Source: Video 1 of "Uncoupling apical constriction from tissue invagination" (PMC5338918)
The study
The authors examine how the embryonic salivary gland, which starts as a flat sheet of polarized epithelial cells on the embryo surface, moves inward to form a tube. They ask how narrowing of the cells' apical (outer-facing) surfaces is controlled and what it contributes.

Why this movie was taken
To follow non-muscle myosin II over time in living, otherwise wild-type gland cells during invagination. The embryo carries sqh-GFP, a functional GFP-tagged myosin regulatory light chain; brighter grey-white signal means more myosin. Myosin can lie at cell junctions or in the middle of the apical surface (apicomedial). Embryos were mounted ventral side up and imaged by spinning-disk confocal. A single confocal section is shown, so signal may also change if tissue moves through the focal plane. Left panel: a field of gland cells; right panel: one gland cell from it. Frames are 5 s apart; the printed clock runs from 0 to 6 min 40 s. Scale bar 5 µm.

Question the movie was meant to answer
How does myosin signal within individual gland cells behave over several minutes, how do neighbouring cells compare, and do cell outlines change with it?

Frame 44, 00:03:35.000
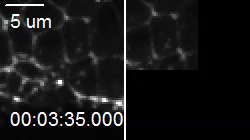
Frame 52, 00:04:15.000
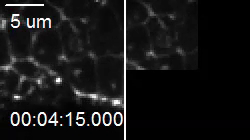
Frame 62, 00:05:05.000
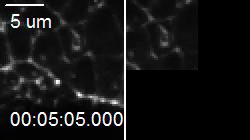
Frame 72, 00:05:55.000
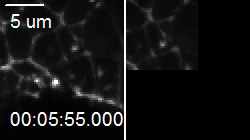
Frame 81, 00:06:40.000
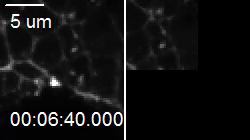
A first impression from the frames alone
The second medial assembly forms a small ring with a dark centre that closes into a single focus. Frames: a diffuse web at frames 52-53 resolves by frames 55-60 into a closed loop with a dim interior, joined to a vertex strand. It tightens with a brighter lower edge at frames 62-67 and is a compact focus by frames 71-72. The first pulse made an open hook that never clearly closed. Medial pulses are usually described as webs, patches or foci. Inference: the loop could be a small actomyosin ring closing like a purse-string, myosin excluded from a central structure such as an apical bulge or a Rok- or microtubule-rich zone, or a dome-shaped apex cut by one section. The loop is only a few pixels across, so its closure is not certain.

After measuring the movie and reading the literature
Central myosin patch briefly shows a gap
In one fly salivary-gland cell, during one of its two pulses, a patch of motor protein on the outer surface formed a small loop with a dim centre for about half a minute, then its two sides drew together and left two spots on a thin strand; what the loop is made of was not tested.

Salivary-gland cells shrink their outer surface with pulses of myosin in its middle. The reader saw the second pulse of one cell form a dark-centred ring and close to a spot. The tests that would decide the cause (a z-stack with membrane, actin and Rok markers) cannot be run on this single-section, single-colour movie. The count is one loop, in one cell, in one of its two pulses.

What is seen. Myosin appears as a diffuse web (frames 50-53). In frames 55-60 a strict closure test finds a dim centre fully enclosed: 23-28 grey levels, weakest rim 33-39, background flicker about 0.3. The right-panel copy and the authors' Figure 2F show it too, but they are the same recording, so they exclude only compression.

The side walls then approach from about 1.3 to 0.5 um, while the long axis hardly shortens. The end state is a bright lower spot, a second upper spot and a strand to the cell corner, so 'closes into a single focus' is not confirmed. With 0.26 um pixels the last step of closure cannot be resolved. The cell narrows only about 10-15%.

What went against a ring. The spread of the medial signal does not shrink steadily, and its total is contaminated by the strand and a junction. The first pulse is an open hook with no sustained hole. A field-wide search finds four lasting holes including this one, and this is not the deepest; the others lie in crowded tissue and cannot be interpreted.

What is inferred. A gap in a contracting mesh is most likely (about 60%). The medial pool here is already known as a web, and fixed late glands show many myosin-edged gaps. Against this, only one gap is resolved in this cell. A domed apex cut by one section (about 20%) is not excluded; the rising peak signal argues only weakly against it. A purse-string ring is least favoured among the contractile readings because of the one-axis collapse. A microtubule hub is an unlikely filling, since its proteins coincide with medial myosin foci; a bulge or vesicle is untested. Division-remnant doughnuts do not form from a web.

The source paper pictures the loop in Figure 2F and calls it pulsatile apicomedial myosin; passages read do not discuss its shape. Title-and-abstract searches found no paper on a closing medial myosin ring in this tissue. What is new is a small descriptive detail of a known pulse.

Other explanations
1. Curved or domed apex cut by one section (about 20%). For: medial myosin lies in the apical 'dome' (PMC3562440); tissue tilts near the pit (Figure 2C). Against, weakly: peak signal rises as the hole narrows. The deciding test, a z-stack, cannot be run.
2. Contractile ring closing like a purse-string (about 7%). For: closed rim while it narrows. Against: one-axis collapse, uneven wall, two-spot end state. Conserved signal and shrinking perimeter could not be tested cleanly.
3. Myosin kept out by a central body: bulge, vesicle or Rok- or microtubule-rich hub (about 10%). For: large medial Rok globules (Figure 3C-D). Against the hub version: placodal Shot foci coincide with the highest medial myosin (PMC4064686) and spectrin and Patronin foci colocalise with medial foci (PMC11361641). Bulge and vesicle are untested.
4. Compression or unconnected specks (about 3%). Against compression: both panels and Figure 2F agree. Unconnected specks below resolution are not excluded.
5. Cleavage-furrow remnant, a known sqh-GFP doughnut artefact (under 1%): this loop forms from a web and collapses in about 70 s.

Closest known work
Nearest: PMC5338918 (source, opened by passages and figures) pictures the same cell and pulse; the passages read do not discuss loop shape.
PMC4064686 (opened by passages): same tissue and reporter, pulses and flows of a medial web driving constriction; no ring in the passages returned.
PMC3562440 (opened by passages): super-resolution medial web with fine links to junctions, apical dome, and sqh-GFP doughnut artefact; not this event.
PMC11361641 (opened by passages): hub proteins share medial myosin foci; no dark-centred loop in the passages returned.
PMC7403717 (opened by passages): mesoderm network and pulses; no loop in the passages returned.
PMC8410080 and PMC6171965: abstracts only; actomyosin edging Arp2/3 caps, and a network model making asters.
Left as new: only the description that one pulse passed through a loop that narrowed from the sides.

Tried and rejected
Registration of the two panels reached correlation of only 0.47, so they were compared by pixel tables and the hole test. Radius of gyration did not show steady contraction; the strand enters the box. Three other lasting holes were found but sit in crowded cells and cannot count as repeats or as controls. The Rok movie is too coarse for a ring test. Not run because the data do not exist: z-stack, membrane, actin or Rok in this cell.

